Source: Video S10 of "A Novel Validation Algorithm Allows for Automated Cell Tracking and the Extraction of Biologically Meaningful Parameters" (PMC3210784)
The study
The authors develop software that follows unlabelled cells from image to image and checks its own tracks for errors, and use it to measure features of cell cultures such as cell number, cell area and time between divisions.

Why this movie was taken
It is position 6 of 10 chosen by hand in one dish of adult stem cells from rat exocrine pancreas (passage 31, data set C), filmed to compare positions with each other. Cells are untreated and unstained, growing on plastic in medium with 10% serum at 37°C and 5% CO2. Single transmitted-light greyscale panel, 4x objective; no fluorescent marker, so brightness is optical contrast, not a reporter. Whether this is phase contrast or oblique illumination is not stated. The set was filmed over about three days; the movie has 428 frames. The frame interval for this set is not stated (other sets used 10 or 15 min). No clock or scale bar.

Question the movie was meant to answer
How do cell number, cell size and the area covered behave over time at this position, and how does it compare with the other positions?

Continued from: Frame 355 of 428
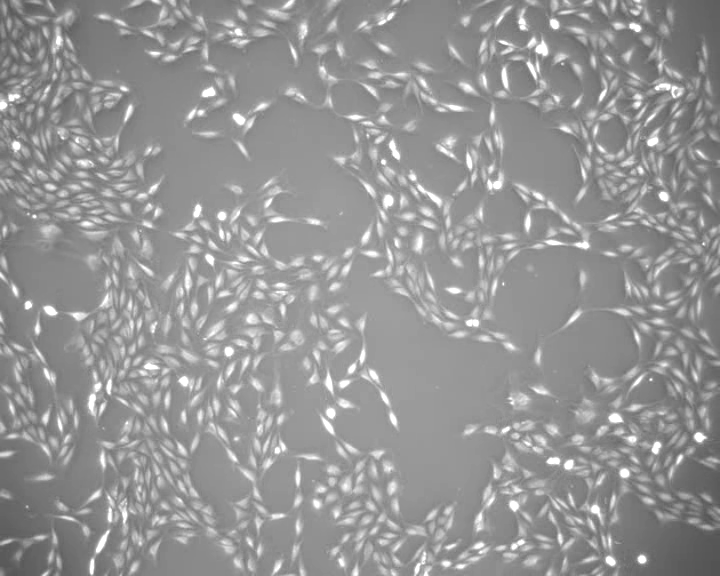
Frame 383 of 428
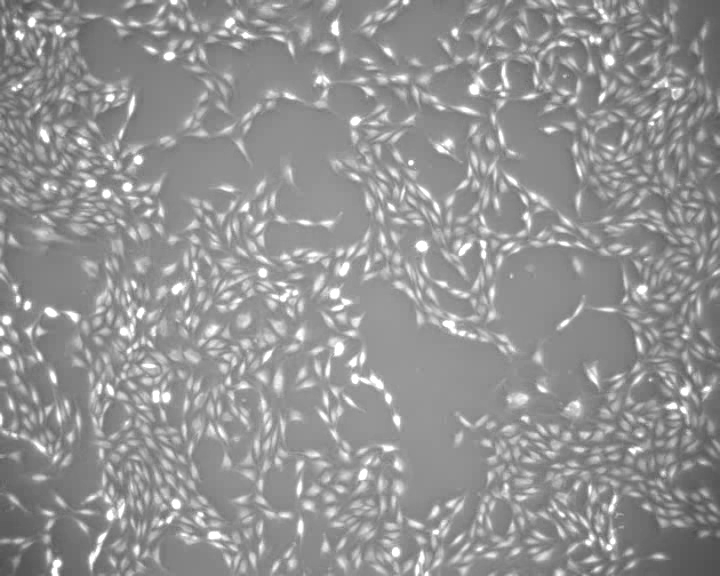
Division now sweeps through the dense left cluster: only scattered cells are round at frame 364, but by 378 about a dozen are rounded or paired, and several round cells still line its right side at 383. Tight packing therefore still does not stop probable mitotic entry. At lower right, about ten cells along the gap-facing side become compact and bright by 360, and most have respread by 364 into a closely packed sheet of small cells, so many were probably finishing division.

The upper-left group loses its isolation. Its last two parent cells round at about 366 and 372, over 100 frames after their birth and well after their relatives, and by 374 a chain of spindles joins the group to the left cluster, probably by mutual protrusion and adhesion. In the right-hand gap, by contrast, the spanning cell shortens and its long bridge breaks, so traction can also undo links.

Two ragged cells above the lower-right sheet become more compact without dividing, favouring retraction or degeneration. Number is about 1,250. The central gap loses roughly a seventh of its open plastic, but number rises faster than covered area, so growth still mainly raises density.

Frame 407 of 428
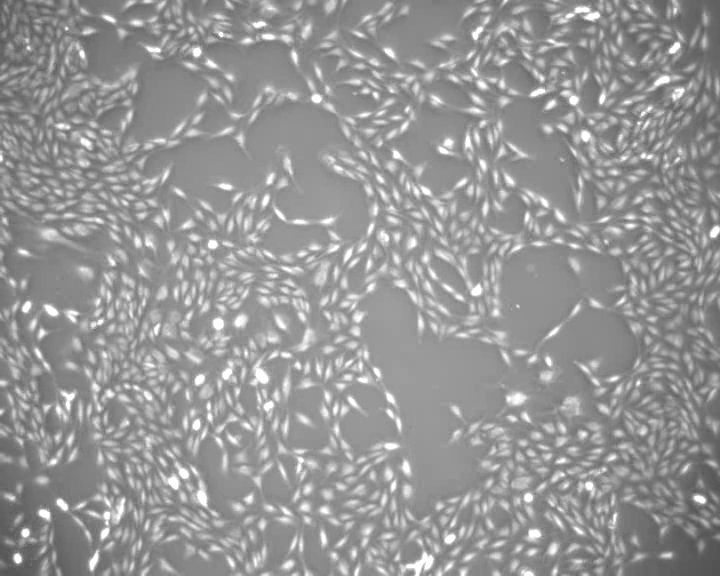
Division still drives growth, with successive neighbourhoods entering mitosis in turn. In the dense left cluster, the round cells of the last wave flatten into a near-uniform sheet of small spindles. At far right, about eight cells are compact and bright at frame 399 and mostly respread by 407. Left of the central gap, several cells become round only in the last four frames, most probably entering mitosis, and one nearby broad, flat cell brightens and contracts.

Cells along the gap's left margin compact, lengthen and link with the group below, so a chain now encloses a small pocket of free plastic. The long cell in the right-hand gap again reaches both margins, so the broken link was re-formed within about 20 frames. Adhesion and tension probably hold these edges taut.

The far-left compact pair and the ragged cells persist. Number is about 1,450, and cells cover about three quarters of the field. The central gap narrows slowly, again by roughly a seventh, while the number of cells per covered area keeps rising.

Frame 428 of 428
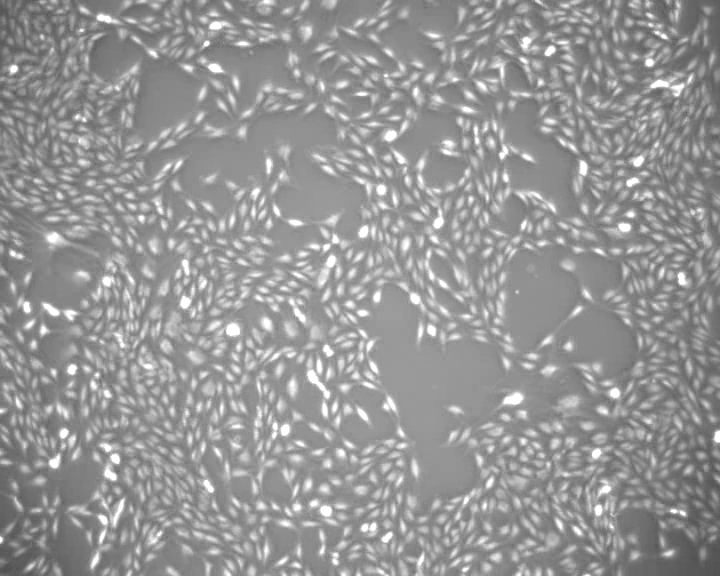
Division continues to the end, and the dense groups absorb most daughters while small pockets begin to fill. As anticipated, the round cells left of the central gap probably finish mitosis: most give way to spindles by frame 411, and few are round by 417. Others round from 421, including a large cell that is bright and spherical only at 428, so contact still does not stop probable mitotic entry. In the left of two pockets beside the gap, a spindle rounds at 421 and has divided by 423, and its daughters stretch across the plastic to bridge the pocket; the right pocket fills more slowly from its margins.

The larger central gap narrows by about a tenth and the cell bridge on its right holds, perhaps because aligned, tense edges favour crawling along margins. The ragged and far-left compact cells remain exceptions.

Number is about 1,600 and cells cover about 80% of the field. That means about four doublings, slightly fewer than an 85–95-frame cycle throughout would give, so early growth lagged, or some cells cycle slowly or leave. Number rose about 17-fold and covered area about 11-fold, so the average footprint shrank by roughly a third.

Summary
These rat pancreatic stem cells crawl on plastic and round up to divide, then re-adhere near their birthplace, so growth builds chains, clusters and finally a perforated sheet. Times assume 428 frames over three days.

About ninety-five mostly spindle-shaped cells start on open plastic. Division is clear by frame 56 (9 h), and rounding and respreading typically take 1–2.5 h. Number reaches about 200 at frame 136 (23 h), 400 at 225 (38 h), 880 in a linked network at 330 (55 h) and about 1,600 at the end; the last values could be off by some 15%, because cells overlap. Cells still round and divide in dense groups, so contact does not visibly stop the cycle. Spindles become shorter and aligned, probably from packing and mutual guidance.

The central gap closes slowly: from frame 330 to 428 it loses about two fifths of its open plastic, through edge advance and local filling.

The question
Number rises throughout by about four doublings, averaging about 18 h. Growth is slower before frame 136 and fastest from 136 to 330, when number doubles about every 90 frames (15 h), close to the cycle of the best-followed family. Any late slowing is uncertain, because dense cells are undercounted. These are net values, since cells can cross the field's edges.

Covered area goes from about 7% to 14% (136), 25% (225), 52% (330) and 80% (428), with gaps remaining. Number rises about 17-fold and area about 11-fold, so area per cell falls gradually by about a third. Thin spread margins may be missed.

Measured the same way, positions 1, 5 and 7 behave alike, with 13- to 15-fold raw increases in number (13-fold here, because the raw count runs high early and low late) and final coverage of 83%, 71% and 83%. Position 5 starts sparser and ends least covered. I did not compare the other six.

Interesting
First, the isolated upper-left family kept its division order in two generations (frames 182, 267), with cycles of 85–95 frames (14–16 h). In the next it drifted apart: one branch divided together after about 80 frames (346–354), the other between 330 and 372, after 80 to over 105. Timing may be partly inherited: in other cultured cells, sisters share p21 levels and G1 length (PMC5364389). I am moderately confident, from one family. Compare tracked sisters and cousins with unrelated neighbours, using a FUCCI reporter.

Second, a few cells sit out the growth. The broad, flat cell below the left cluster shows no division from frame 120 to the end (about 50 h). It could be senescent, polyploid or differentiated; confidence is moderate to frame 330 and low later, when neighbours overlap it. A compact, bright upper-central cell apparently stays undivided from frame 50 to 294, then vanishes in one frame, probably by detaching. Stain for senescence-associated β-galactosidase, EdU and DNA content.

Third, cells bend around rounded gaps that persist (330, 428), suggesting taut contractile margins that favour crawling along edges over entry. A bridge across the right-hand gap broke near frame 376 and re-formed by about 399, as expected if it carries tension. The shape is clear, the mechanism a guess. Cut an edge by laser, inhibit myosin II, or vary the substrate coating to test whether poor local adhesion is responsible.

